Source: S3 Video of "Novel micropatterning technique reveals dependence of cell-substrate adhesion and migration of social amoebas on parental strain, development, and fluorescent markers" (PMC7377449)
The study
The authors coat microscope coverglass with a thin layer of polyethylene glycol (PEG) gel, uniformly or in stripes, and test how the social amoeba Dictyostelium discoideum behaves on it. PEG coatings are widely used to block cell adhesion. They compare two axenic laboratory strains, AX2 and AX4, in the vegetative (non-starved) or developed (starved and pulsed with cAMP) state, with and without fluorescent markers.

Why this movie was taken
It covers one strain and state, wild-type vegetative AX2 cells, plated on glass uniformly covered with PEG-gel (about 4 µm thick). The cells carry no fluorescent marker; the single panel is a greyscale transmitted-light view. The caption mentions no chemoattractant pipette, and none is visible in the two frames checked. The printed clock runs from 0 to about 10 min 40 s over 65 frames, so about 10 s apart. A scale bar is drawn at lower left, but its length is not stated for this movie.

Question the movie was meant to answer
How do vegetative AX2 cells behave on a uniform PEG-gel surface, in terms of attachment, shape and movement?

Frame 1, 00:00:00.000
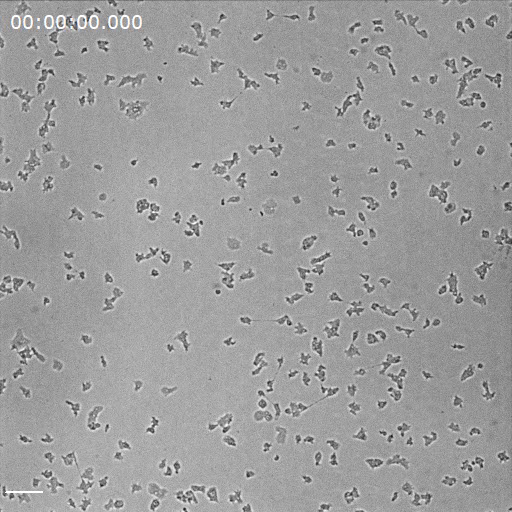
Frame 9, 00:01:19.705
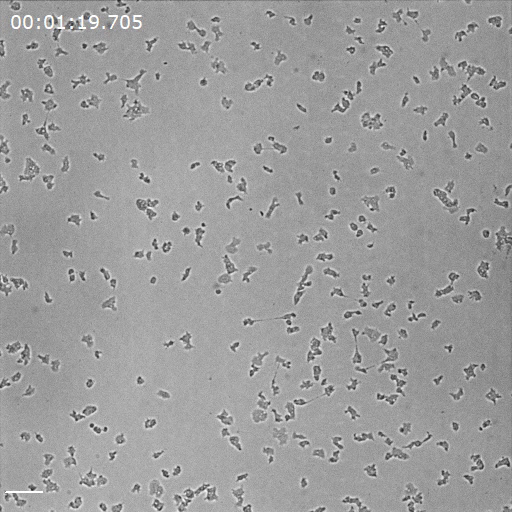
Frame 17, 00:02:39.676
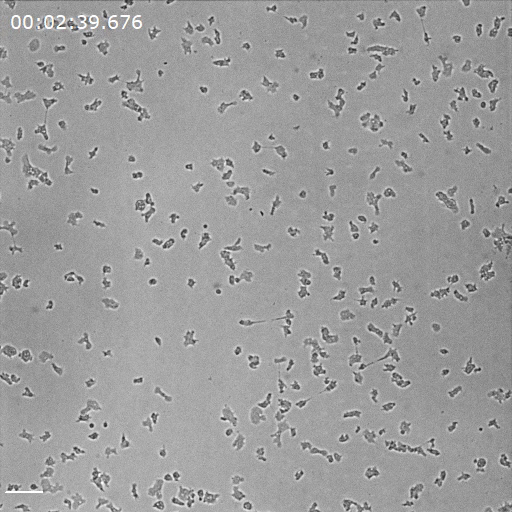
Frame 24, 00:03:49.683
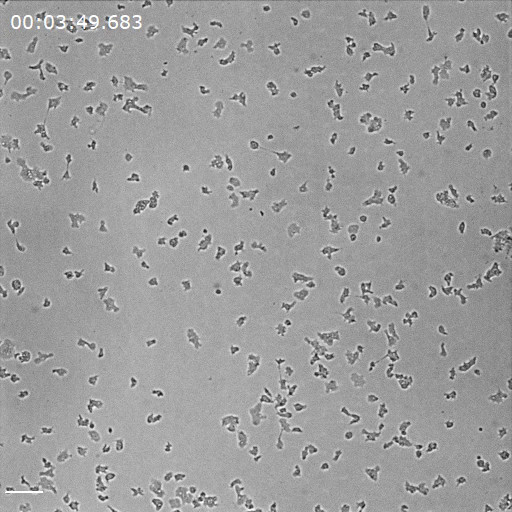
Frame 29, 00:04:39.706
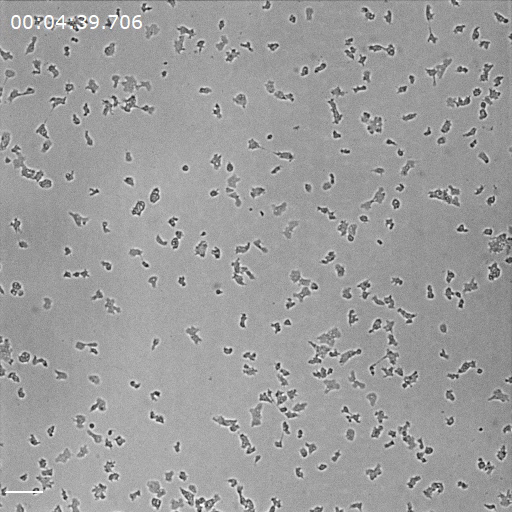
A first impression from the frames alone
Vegetative AX2 cells grip, spread and crawl for nearly 11 minutes on a PEG gel meant to prevent adhesion. Seen: most cells are lobed or angular in the first frame. Neighbours move in different directions while small specks stay fixed. Cells flatten in place as late as about 9 min, and a drifting out-of-focus cell passes without carrying attached cells along. Known: PEG is widely used as a non-adhesive coating, and Dictyostelium lacks animal-type integrins and can hold surfaces through less specific attraction. Inference: the grip needs no specific ligand, or the cells condition or bypass the gel surface. The notes' comparison with companion AX4 movies suggests strain-dependent grip, which would be unexpected for two axenic lines.

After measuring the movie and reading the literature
Growing AX2 amoebae crawl on a PEG gel
In one movie, growing amoebae of one laboratory strain change shape and crawl in random directions on a PEG gel expected to resist cell attachment, which the authors report themselves; how firmly the cells hold on, and why, was not tested.

Three tests this claim would need cannot be run on the files: shear or washing for grip strength, contact imaging, and imaging of gel continuity. What follows concerns movement in one movie.

Dictyostelium lacks animal-type integrins, and PEG is generally used to stop cells attaching. The first reader saw growing AX2 cells crawl on a PEG gel. They do. Of 442 tracks, 396 moved more than 2 px in two minutes (median 6.2), against 0.2-0.36 px for fixed specks. Single-cell-sized blobs gave 271 of 306. Directions were random (order 0.019, p=0.85), whereas developed AX4 cells, which the authors describe as floating, shared a direction (0.64, N=168). Population speed stayed level, but only 57 of 276 starting objects could be followed throughout, so 'nearly 11 minutes' describes the population.

Some results cut the other way. About 10% of tracks hardly moved. Cells grew slightly rounder and darker, by mild rounding or focus drift. Late flattening is visible but was not counted. The 'drifting cell' is a one-frame smear.

Local gaps in the gel are unlikely, because all field blocks behave alike and cells spread over new ground. A gel that was poor everywhere is not excluded. Weak attachment remains the best explanation, at about 80%; that it is non-specific is inferred from published work. Conditioning of the gel remains possible, since the authors avoided PEG-exposed cells in their force tests.

The paper states the result: vegetative AX2 cells elongate and move randomly on PEG, and AX4 cells migrate less. I add counts: 6.2 against 1.8 px, from one movie per strain, with weak shared motion in the AX4 movie. An earlier paper found that developed cells neither adhered nor migrated on a different PEG surface.

Better crawling should not be read as stronger grip. On PEG the authors measured 0.2 nN for vegetative AX2 and 1.4 nN for vegetative AX4, and work of adhesion agrees. I found no discussion of this mismatch. Developed AX2, at 0.5 nN, also crawls, so force and crawling are not simply reversed. PaxillinB mutants show weaker adhesion with faster movement, but culture or gel differences could equally explain it. Replicated tracking and shear on the same slide would be needed. The observation is real and already reported.

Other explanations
1. Drift or floating: about 3%. Against: order 0.019, p=0.85, while S2 drift is detected; specks fixed.
2. Gaps or a poor gel: about 10%. For: continuity not imaged; cells prefer glass. Against local gaps: uniform movement and growing coverage. A slide-wide poor gel is not excluded.
3. Swimming or adhesion-free crawling: about 7%. Against: flattening in place and pairs stretched between two ends, by eye only.
These three and the main explanation (80%) sum to 100%.
4. Conditioning of the gel by the cells, a possible cause within the main explanation: about 15%. For: the authors took force-test cells from glass to avoid PEG-adapted cells. Against: no rise in movement with time, though cells had about 10 min to settle.
5. For the AX2/AX4 difference only: a true strain difference about 55%; culture, gel or plating differences between two single movies about 45%. S4 also has weak shared motion (order 0.10, p=0.058; small blobs 0.21, p=0.004), so part of its movement may be passive.

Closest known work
Nearest: PMC7377449 (source, opened) reports the observation and the strain difference in words. Left as new: track counts, and noting the mismatch between crawling and its own forces.
PMC3916393 (opened): developed cells move similarly on glass, BSA, PLL and FCC, but neither adhered nor migrated on a commercial dense PEG surface (data not shown). Different PEG and state; opposite PEG outcome.
PMC10983970 (opened, passages): altered PaxillinB recruitment gives weaker adhesion and faster migration. Same direction as the mismatch; mutants, not strains, not PEG.
PMC4172474 (passages; abstract): traction on many substrates; adhesion falls at least 10-fold in development.
PMC5735089 (passages): on Lipidure all cells wash off. A different coating.
PMC9197732 (passages): review noting PEG chains as antiadhesive for Dictyostelium.
PMC3432024 (abstract only): innate non-specific adhesion.

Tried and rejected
Stage drift and shared flow: rejected for S3. Local gel patches: no sign. Decline of movement: none. Dependence on threshold or linking radius: none. Merged blobs as the source of movement: single-cell-sized blobs move alike. The passing-cell flow test: rejected. An automatic flattening count: not specific. Removing one median drift vector leaves 5.4 px in S2, so displacement alone cannot identify crawling; shared direction is needed. Threads between cell pairs: seen, not counted. Five literature searches found no closer case.

